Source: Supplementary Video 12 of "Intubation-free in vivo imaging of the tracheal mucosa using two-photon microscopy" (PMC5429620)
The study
The authors built a window and side supports that hold the surgically exposed trachea of a living, anaesthetised, spontaneously breathing mouse still for two-photon microscopy without a tube inside the airway, and use it to film the airway lining.

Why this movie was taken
It is the first of two examples of fast imaging of instilled particles in the intubation-free setup. Yellow/green fluorescent 0.5 µm polystyrene beads (shown yellow), present singly or as aggregates, were given by the oropharyngeal route to a UBC-TdTomato mouse, whose cells fluoresce red; the red here is the apical layer of the tracheal epithelium. One panel, a single optical plane recorded at video rate rather than as Z-stacks, so objects can leave focus. Breathing may shift the picture. The clock (h:mm:ss) runs from 0:00:00 to 0:00:59; the exact frame interval is not stated. Scale bar 100 µm. The direction of the head in the image is not stated.

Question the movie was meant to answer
What do the beads do at the epithelial surface over about a minute, and if they move, where, in what direction and how fast?

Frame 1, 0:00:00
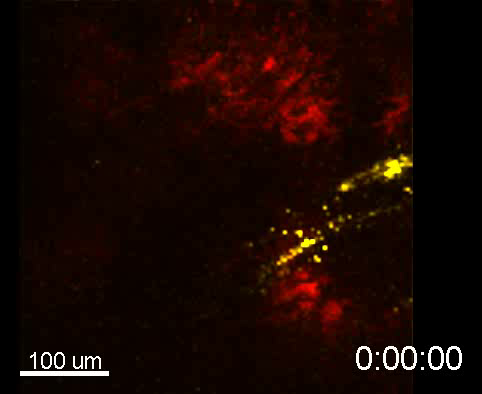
The tracheal lining of a living, breathing mouse is a self-cleaning surface. Ciliated cells beat in coordinated waves within a thin watery layer, while secretory cells (mostly club cells in the healthy mouse) supply secretions, including mucins that can trap particles. In other airway work, this transport carries inhaled material toward the larynx to be swallowed, at micrometres to tens of micrometres per second. The inert beads act as tracers: their paths should reveal where surface fluid and mucus are carried, although neither cilia nor mucus is labelled.

At this moment the TdTomato-expressing epithelium appears only in patches, probably because the flat optical plane cuts the apical layer of an uneven, curved surface. Dark areas therefore need not lack cells. The beads are unevenly distributed: many lie scattered, but others form a row about 50 µm long and a roughly parallel strand, with a large aggregate, that continues beyond the field. Most spots look far wider than 0.5 µm, so they may be clumps or blurred, saturated beads. The shared alignment suggests that mucus strands hold the beads or that flow has drawn them into lines; surface folds could also collect them. One frame cannot show whether they are moving, or which way.

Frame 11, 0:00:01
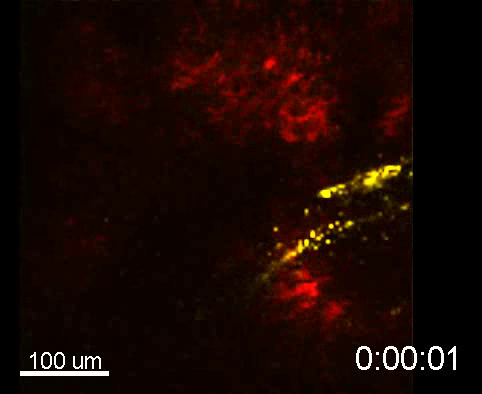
The surface layer is carrying the beads across a stationary epithelium, as expected if beating cilia are driving the fluid and mucus above them. The large aggregate and the inner end of its strand both advance roughly 22–25 µm along the strand's axis, away from the field edge, while the TdTomato-positive cells hold their positions. A breathing shift would have moved cells and beads together. Over about 1.15 s this is roughly 20 µm/s, within the tens of micrometres per second known for mucociliary transport, though below an average of about 55 µm/s measured on the mouse tracheal wall in other work (PMC8959816).

The strand keeps its spacing as it glides, so its beads are probably held together by mucus or carried in the same stream. In the neighbouring row, beads flicker on and off, but those that stay visible move the same way at about 20 µm/s, so this lane is also a moving stream. This weakens the idea of beads merely resting in a fold, though a fold could still guide the flow. Without the head's direction, transport toward the larynx cannot be confirmed.

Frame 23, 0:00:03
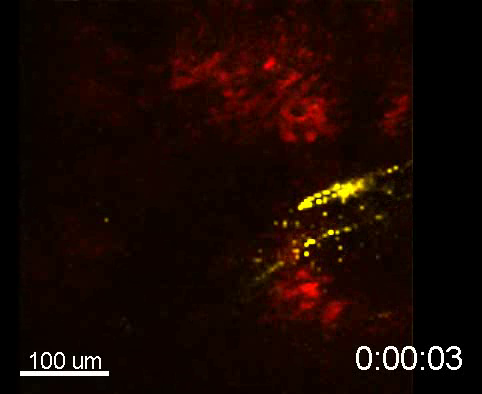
Transport continues steadily in the same direction, so the ciliated surface is probably giving a sustained push rather than an occasional shove from breathing. The upper strand's leading tip and its large aggregate each glide about 30 µm further along its axis while the TdTomato-positive cells stay put. Over about 1.4 s, this gives about 20 µm/s, unchanged. The tip and aggregate stay about 55 µm apart, supporting carriage as one unit, probably in a mucus strand, while single beads follow along the same track.

The neighbouring lane carries looser beads at the same speed, and it thins and fades beside the lower epithelial patch, where surface curvature may take beads out of focus; it need not mean they stop. On the far side of that patch a few faint beads run roughly the same way but more slowly, at about 12–13 µm/s, so flow over the lining is not uniform.

One isolated spot far ahead of the strands stays in place, flickering. If it is a bead, it may be stuck to the epithelium or outside the moving layer, so transport may not capture every particle.

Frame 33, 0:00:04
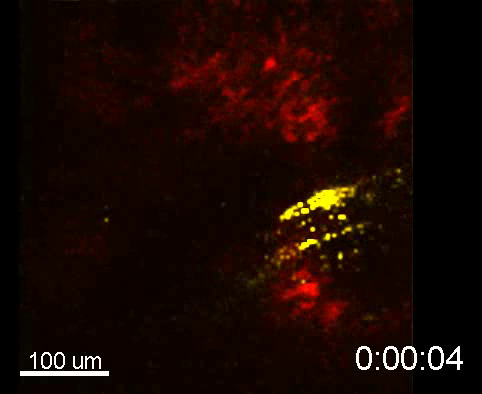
The ciliated surface keeps driving the mucus-like strand forward without a visible pause or reversal. The leading tip and large aggregate each advance about 25 µm, while the TdTomato-positive cells below hold position. Over about 1.15 s, this again fits a speed near 20 µm/s, and it argues against a push timed to single breaths.

The path is now curving. The tip veers toward the neighbouring lane at a steeper angle than the aggregate behind it, so the strand arches while keeping its tip and aggregate about 55 µm apart. A strand that bends without breaking is probably a flexible, cohesive mucus thread, following a local change in flow or surface shape. Behind it, the track carries fewer, dimmer beads, so its supply may be tapering or those beads may lie out of focus.

In the neighbouring lane, beads flicker but keep travelling in the same direction at about 21 µm/s, so the lane stays occupied because new beads replace those that leave. The isolated spot far ahead has not moved, which strengthens the idea that, if a bead, it is attached.

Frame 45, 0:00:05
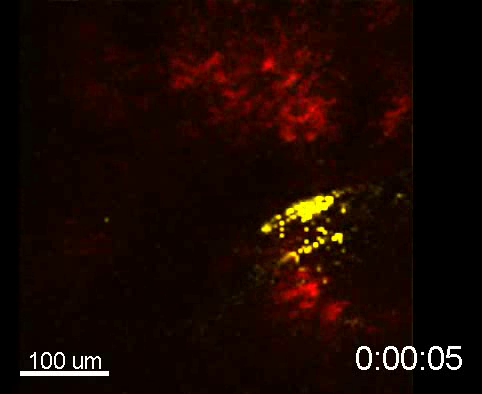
The ciliated surface is still carrying the mucus-like strand forward, with no pause or reversal, as expected from many cilia sharing the load. The large aggregate advances about 22–27 µm and the leading tip slightly more past stationary TdTomato-positive cells. Over about 1.4 s this is again close to 20 µm/s, so transport has not measurably slowed.

The aggregate now follows the steeper course its tip took earlier. Their spacing remains about 55–60 µm and the strand bends no further, which suggests a local flow path or surface contour is steering a cohesive thread. More individual beads stand out within the aggregate, but a change in focus could explain this better than dispersal.

The neighbouring lane stays occupied while its flickering beads pass through it at about 20 µm/s, so loose particles and the bound load are moved alike. The isolated spot ahead remains fixed.

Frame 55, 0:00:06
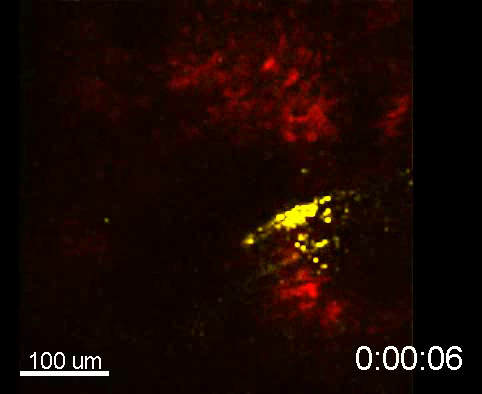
The ciliated surface carries strand, clump and loose beads together, as if one moving layer of mucus or fluid spans both lanes. The large aggregate advances about 20 µm past the stationary TdTomato-positive cells, a cluster in the neighbouring lane covers nearly the same distance, and beads between the lanes keep pace. Over about 1.15 s, that is near 18–20 µm/s.

The strand's tip gains slightly more, about 25 µm, widening its gap from the aggregate to about 60 µm while the link between them thins. Cilia ahead may be stretching an elastic thread, though defocus could produce part of this.

The lower lane's front fades beside the lower epithelial patch, probably leaving focus. A new bead comes into view above the strand, while the isolated spot ahead stays fixed.

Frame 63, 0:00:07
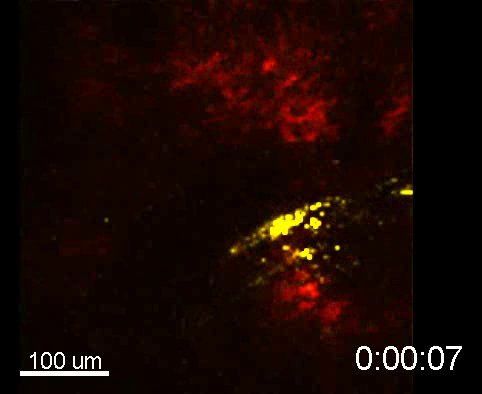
The ciliated surface is still carrying the strand and its neighbours together, and it now brings a second compact group of beads into the field along the upper track, about 140 µm behind the large aggregate. This weakens my suggestion that the track's supply was tapering: particles seem to arrive in batches, probably as separate clumps caught in mucus, although a change in focus could contribute to the new group's brightness.

The strand's tip advances about 20 µm and the aggregate slightly less, while the TdTomato-positive cells hold position. A cluster in the lower lane and a bead near the new group probably cover similar distances, though flicker makes their identities less certain. At roughly one second elapsed, transport remains near 15–20 µm/s, so the moving layer appears fairly uniform along and across the lanes.

The tip leads the aggregate by about 60–65 µm, too small a change to show further stretching. The lone bead above the strand fades from view, probably by leaving focus, and the isolated spot ahead stays fixed.

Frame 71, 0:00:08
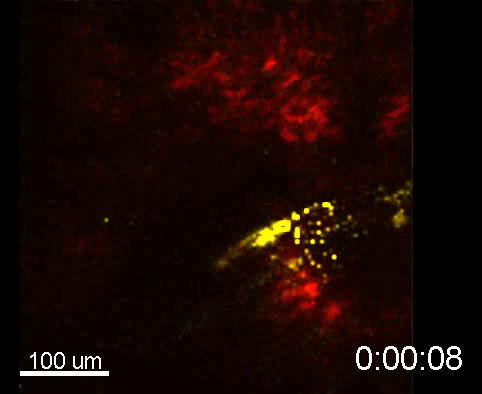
The ciliated surface keeps moving strand, lower-lane cluster and later arrivals together. The large aggregate advances about 20 µm and the strand's tip slightly more, past stationary TdTomato-positive cells; over about 0.9 s, speed remains near 20 µm/s. The tip and aggregate stay about 60–65 µm apart, so the thread behaves as a cohesive unit rather than continuing to stretch. The tip blurs, and the lower-lane cluster dims as it approaches the lower epithelial patch, probably because both leave focus.

Behind the aggregate, many separate beads now fill the space between the lanes. They flicker, yet they advance at the same 20 µm/s as the aggregate. They could be single beads travelling in a thinner mucus sheet, or beads shed from the clump, but neither is demonstrated.

The group that arrived earlier has moved inward by a similar distance and become diffuse. A second blurred clump has entered just below it, supporting delivery in batches. The isolated spot ahead remains fixed.

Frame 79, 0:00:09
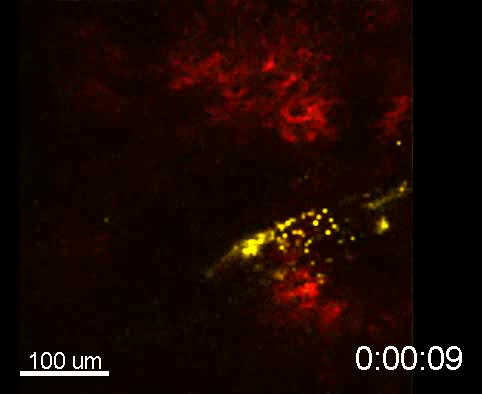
The ciliated surface keeps carrying its load at one pace, and the later group on the upper track has resolved into a second strand, about 45 µm long and roughly in line with the first. Mucus probably keeps forming threads along this route, or flow draws beads into line there. The large aggregate, second strand, clump below it and lower-lane cluster each advance about 20 µm past stationary TdTomato-positive cells in about 0.9 s, near 20 µm/s. The first strand's tip gains slightly less, but it is too blurred to show a slowdown.

The sharp, scattered beads look as if they linger near the lower epithelial patch, yet individual beads cross that zone at about 20–22 µm/s. Beads therefore pass through a fixed zone of focus, with newcomers sharpening as leaders blur, which weakens the idea of shedding from the aggregate.

A lone bead appears beside the far epithelial patch, so particles also occur outside the two lanes. The isolated spot ahead remains fixed.

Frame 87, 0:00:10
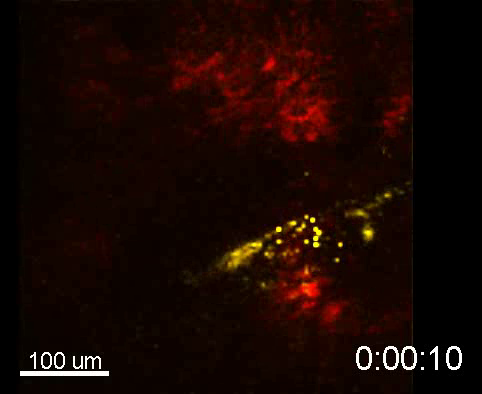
The ciliated surface is still carrying large clumps and small beads at one steady pace. The large aggregate, the second strand and the clump below it each advance about 17–20 µm past stationary TdTomato-positive cells in about 0.9 s, near 20 µm/s. They move as one, probably because mucus binds them into a load spanning many cilia. The aggregate also blurs along its length, as its tip did at this point on the track, so it is probably leaving focus rather than dispersing.

The sharp beads beside the lower epithelial patch flicker strongly, but those that can be followed travel at about 21 µm/s in the same direction. A lone spot between the lanes and the far patch also moves at about 21 µm/s; its seeming return to one place comes from successive beads crossing the focal plane. Loose particles are therefore cleared as fast as bound ones.

The isolated spot ahead blinks on and off without moving, as an attached bead might if its signal is weak.

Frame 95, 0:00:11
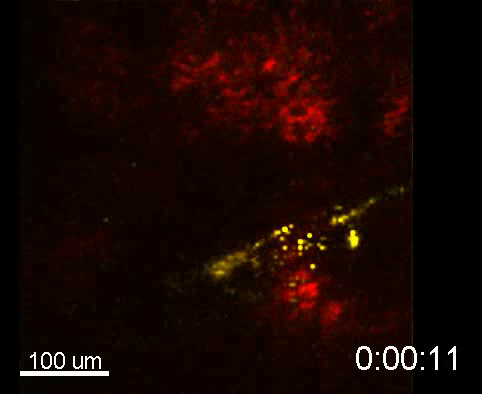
The ciliated surface is still carrying every large load at one pace: the large aggregate, the second strand and the clump below it each advance about 17–21 µm past stationary TdTomato-positive cells in about 0.9 s, close to 20 µm/s. The second strand now trails back almost to the field edge, roughly 90 µm in all, so mucus or flow keeps lining particles up along this route. The first aggregate dims further while the clump sharpens, as expected if particles rise or sink through a fixed focal plane on a curved surface.

The sharp small beads move forward with the rest at about 20 µm/s, the rear of their group staying about 30 µm ahead of the clump. They are carried along and lost from focus at the front, while their rapid flicker is shared by the fixed spot far ahead and so need not mean movement. The lone spot toward the far patch shifts in the same direction, then vanishes.

The fixed spot is still in place, blinking, so it has not detached.

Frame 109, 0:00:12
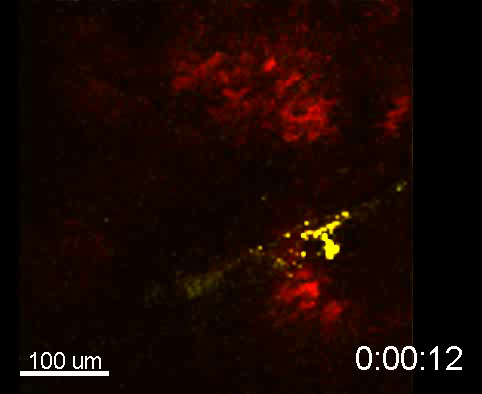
The ciliated surface is still carrying its loads together, and the second strand and the clump below it now look like one branched mass. Both advance about 28 µm past stationary TdTomato-positive cells without a pause. Over about 1.6 s that is 17–18 µm/s, close to the earlier pace. The two stay about 25 µm apart while beads become visible between them. They were therefore probably already linked in one mucus web, parts of which are coming into focus. Fresh joining of the two is possible, but nothing shows them closing together.

The first aggregate travels slightly further, about 34 µm or 21 µm/s, and fades, again suggesting loss of focus. Small beads trailing it keep to about 20 µm/s, so the same layer carries them.

The faint spot far ahead holds its place throughout, as a bead stuck to the epithelium would.

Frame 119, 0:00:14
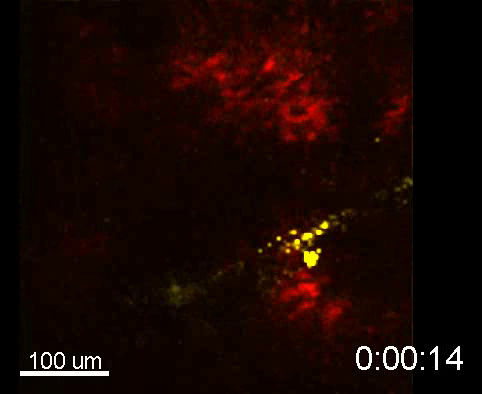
The ciliated surface keeps carrying the branched mass as one load. The compact clump and the strand each advance about 25 µm past stationary TdTomato-positive cells in about 1.15 s, still about 25 µm apart, near 20 µm/s. Beads on the strand and between strand and clump keep switching between merged and separate, while the clump holds together. The clump is therefore probably tightly bound, while the looser beads may bob through the focal plane within soft mucus. A row of small beads now leads the strand, but it could have come into focus rather than been pulled out.

A lone bead beside the far epithelial patch near the field edge also travels at about 20 µm/s, on a slightly steeper course toward the lanes, so transport extends beyond the bead-rich lanes: these lanes would mark where particles are concentrated rather than the only place cilia drive flow.

The first aggregate, now faint, keeps pace, and the faint spot far ahead remains fixed.

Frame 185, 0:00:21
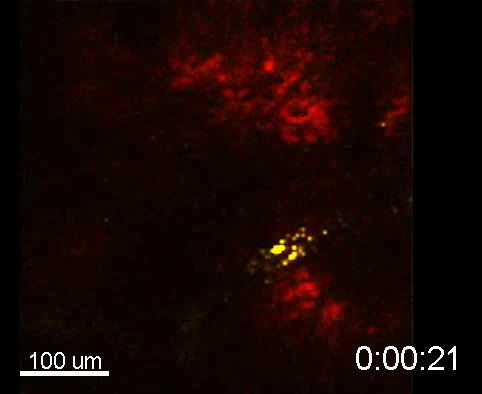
The ciliated surface has replaced one batch of cargo with the next: the beads now beside the lower epithelial patch are not the branched mass seen earlier. That mass curved past the patch and blurred out beyond it, while a third aggregate entered along the upper track and travelled about 140 µm into nearly the same place. Both moved at roughly 21–23 µm/s past stationary TdTomato-positive cells, little changed from before.

The first aggregate, blurred but still traceable, crossed almost the whole field by about 0:00:20, some 400 µm from where it began, at about 20 µm/s. Beyond the patch it kept a shallower course than the branched mass, which turned more steeply, so the flow fans out there.

Each batch sharpens near the patch and fades beyond it, which strongly supports a fixed zone of focus on a continuous route. Behind the third batch the track is nearly empty, so delivery remains intermittent.

Lone beads toward the far patch run roughly parallel at a similar speed. The faint spot far ahead is still in place but dimmer, probably attached to the epithelium.

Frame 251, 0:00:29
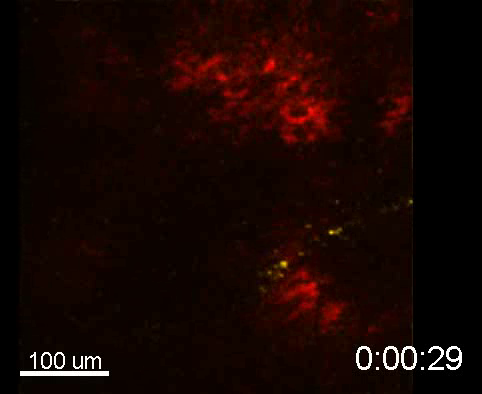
The ciliated surface has passed on the third batch of beads and brought up a fourth, still without a pause or reversal. The third batch blurred away beyond the lower epithelial patch. The fourth entered faint along the upper track, sharpened on its approach, and now dims beside that patch after travelling about 145 µm. Over roughly 6.5 s this gives about 23 µm/s, past stationary TdTomato-positive cells. Such steadiness over many breaths fits continuous ciliary transport rather than pushes from breathing.

A small fifth group follows about 65 µm behind on the same curving path, with a thin line of beads reaching back to the field edge. The last two loads are smaller than the third, so the bead supply may be running down while transport itself is not.

Lone beads near the field-edge epithelial patch move roughly parallel, at least one perhaps slower, near 14 µm/s. The faint spot far ahead stays fixed.

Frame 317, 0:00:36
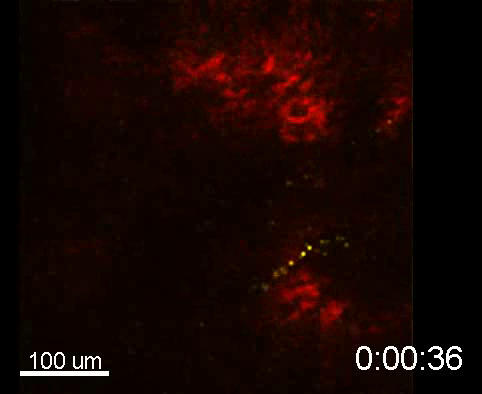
The ciliated surface is still carrying beads along the same curved route, now mostly as small groups and strings rather than large clumps. The fourth batch blurred away beyond the lower epithelial patch, the fifth followed, and further groups took its place. Trackable beads gain roughly 25–30 µm in each interval of about 1.2 s, or some 20–25 µm/s, past stationary TdTomato-positive cells.

The latest beads form a chain, with its clearest stretch about 65 µm long, steeper in front than behind. Fresh beads repeatedly adopt the same bend, so it probably belongs to the local ciliary flow or surface contour rather than to any one thread. Mucus may link the beads, but flow alone could line them up.

Between the lanes and the far patch, lone beads run roughly parallel at about 22–25 µm/s, so the flank is not generally slower. Others pass over the field-edge patch. Arrivals continue, though modestly, so my idea of a dwindling supply fits only load size. The faint spot far ahead has dimmed but still blinks at exactly the same place, so it has not been swept away.

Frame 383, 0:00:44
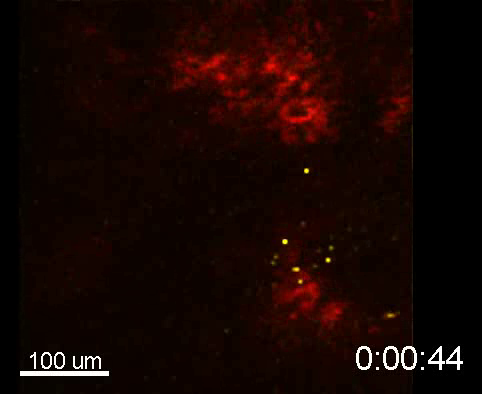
The ciliated surface has cleared the chain and now carries mostly dispersed single beads and small clumps, with no sign of transport stopping. Beads on the main route pass the lower epithelial patch at about 24–27 µm/s, and one nearer the far patch at about 25 µm/s, against stationary TdTomato-positive cells. This is roughly a fifth faster than the large loads crossed the same stretch early on. Loose beads then also moved at about 20 µm/s, so clump drag on each bead does not explain the rise; a lighter overall load or faster ciliary beating could. An invisible mucus sheet could still link them.

The bright beads briefly thin out and then return, which fits patchy arrivals, although focus may add to it.

A smeared clump now enters at the field edge beyond the lower patch, where a few beads also passed in the first seconds, and moves more slowly, at about 16–19 µm/s. Its course is shallower than that of the bead near the far patch, so flow may converge slightly near the field edge instead of being strictly parallel; two tracks cannot settle that.

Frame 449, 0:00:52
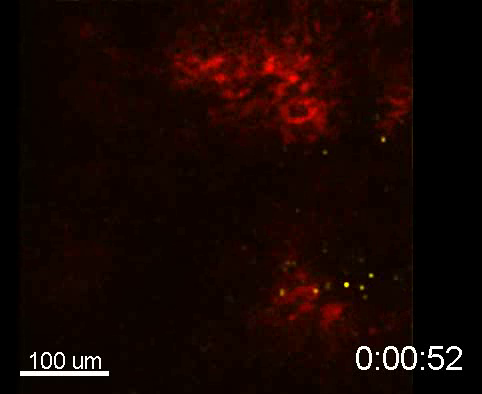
The ciliated surface keeps clearing loose beads along the usual route, but the smeared clump on its far side shows that speed varies locally. The clump gains only 17–20 µm per 1.25 s at first (about 14–16 µm/s), then roughly 27 µm per step (about 21–22 µm/s) as it rounds the lower epithelial patch, before blurring away. The TdTomato-positive cells stay put, so cilia near the patch may drive it harder, or the clump may lift away from slower fluid; its blurred outline leaves either open.

On the main route, a loose trio of beads advances about 33 µm in the last step, near 26 µm/s, with its spacing largely kept. A bead beside the far patch covers about 29 µm more steeply, while the clump's course stays shallower, modestly supporting converging flow. A few beads now lie in focus over the lower patch itself, so fading there was not a sign of stopping. Transport shows no decline, only patchy arrivals of small loads.

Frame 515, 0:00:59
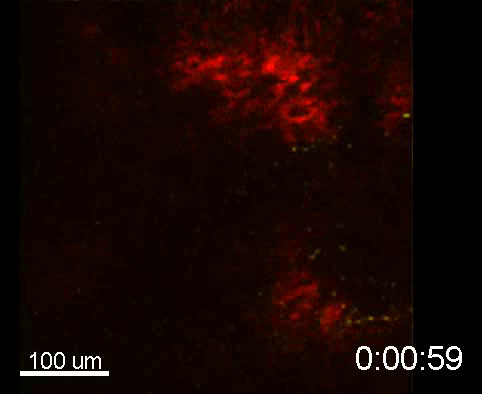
The ciliated surface ends the minute still clearing beads, and it brings in another chain beside the lower epithelial patch. The chain's spacing stays nearly fixed as it advances about 28 µm in roughly 1.2 s, or 23 µm/s, past stationary TdTomato-positive cells. By the end it extends at least 50 µm toward the field edge. Mucus may link its beads, although shared flow could also preserve their order. Loose beads cross the lower patch at about 22–30 µm/s, flaring and then vanishing as they probably leave focus.

New beads pass beside the far patch mostly at about 22–25 µm/s. They run nearly parallel to those over the lower patch, and both slant the same way; only the chain's lane is clearly shallower, by about 10–15°. Lanes that enter at different slants therefore draw closer near the field edge but do not head toward each other at the patches, so the convergence is local.

Across the minute, sustained motion in one overall direction, mostly at 15–30 µm/s, supports mucociliary transport rather than pushes from breathing. Batches vary, but transport does not visibly decline. Whether it runs toward the larynx remains untested.

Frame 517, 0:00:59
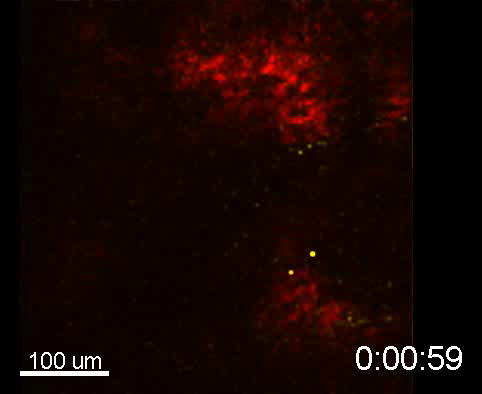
The ciliated surface has little time to move its cargo in this last step, which lasts only about a quarter of a second. At 20–25 µm/s beads should gain just 5–6 µm, too little for a reliable speed from two frames. The TdTomato-positive cells stay in place, and the chain beside the lower epithelial patch stays near its position but dims and breaks up.

Some beads change brightness much faster than they travel. One near the lower patch flares almost where it was, another appears brightly at the patch's edge, and one beside the far patch flares, then dims within a few micrometres. Being carried out of focus along a curved surface is too slow to explain such flashes alone. The fixed spot far ahead blinked just as strongly earlier without moving, so the flashes need not come from transport: weak signal from sparse sampling, or bobbing through the focal plane, could cause them. The lining itself brightens and dims by a few per cent about 1.6 times a second, probably because breathing nudges it through focus, but the flashes do not follow that rhythm. Nothing here suggests transport has stopped.

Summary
The tracheal lining clears particles continuously. Ciliated cells, unlabelled here, probably beat together to drive surface fluid and mucus past stationary TdTomato-positive cells. Between 0:00:00 and 0:00:11, a large bead aggregate travelled about 220 µm at roughly 20 µm/s, with a strand leading it; blurred, it then crossed to the far side of the field by about 0:00:20, some 400 µm in all. A second strand and clump followed along the upper track from about 0:00:07, a third batch by 0:00:21, and fourth and fifth groups by 0:00:29. Later cargo was mostly small chains and loose beads, with beads still passing at 0:00:59. Beside the lower epithelial patch, bead speed rose from about 20 µm/s in the first 15 s to 23–25 µm/s around 0:00:35–0:00:50. Mucus probably binds the cohesive strands, although shared flow could also align beads. Transport showed no pause or reversal, although the lining's brightness pulsed about 1.6 times a second, probably with breathing, which argues against single-breath pushes. Fading near the patch was probably loss of focus along a curved surface. Rapid flashes are shared by a fixed spot, so they need not reflect movement.

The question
The beads are carried across the epithelium, singly, in chains and in clumps, in one overall direction: inward from the field edge, curving past the lower epithelial patch. Most travel at about 15–30 µm/s, large loads near 20 µm/s, and loose beads beside them at the same speed. A lane beyond the lower patch was slower at first (12–13 µm/s), and a clump there later began at about 15–19 µm/s. The aggregate's successive positions at 0:00:00, 0:00:06 and 0:00:11 show this best; 0:00:21–0:00:29 show later batches repeating the route, and 0:00:44–0:00:59 show loose beads and other lanes. The movie answers clearly that beads move, along which path and at what projected speed; a curved surface cut by one plane could hide part of the true speed. It does not show whether they head toward the larynx, or that cilia are the motor. In the authors' intubated recording (Supplementary Video 11) bead masses stay almost in place, so transport is not an automatic drift of the preparation.

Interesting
1. Successive loads bend at the same place. Lanes draw together near the field edge, run nearly parallel beside the patches, and fan out beyond: the first aggregate kept a shallower course than the branched mass. Local cilia orientation, or surface contour, could steer clearance. In other work on mouse trachea, beads moved as discrete streams or rafts, often not straight and at different rates (PMC8959816). The bend is well supported; the fanning rests on two loads and the projection of a curved surface. Volumetric bead tracking followed by staining of cilia orientation in the same region would test it.

2. Strands keep much of their spacing while travelling and bending, yet loose beads keep pace, and the whole stream quickens as the load thins. An invisible mucus sheet or thread could carry both, or beads may simply share flow; a lighter load or faster beating could explain the rise. Cohesion and the rise are fairly secure, the causes guesses. Labelling mucins with a fluorescent lectin, then loosening mucus with a reducing agent while filming ciliary beating, would separate these.

3. A faint spot far ahead held its place from the first second to at least about 0:00:44, dimming steadily, while other beads passed elsewhere. It could be a bead attached to cells or below the moving layer, as the authors describe a few beads left adhering after the stream in Supplementary Video 10, but may be autofluorescence. Dimming could be bleaching or slow focus drift; confidence is low. Z-stacks with spectral imaging, plus cilia labelling, would show what and where it is.

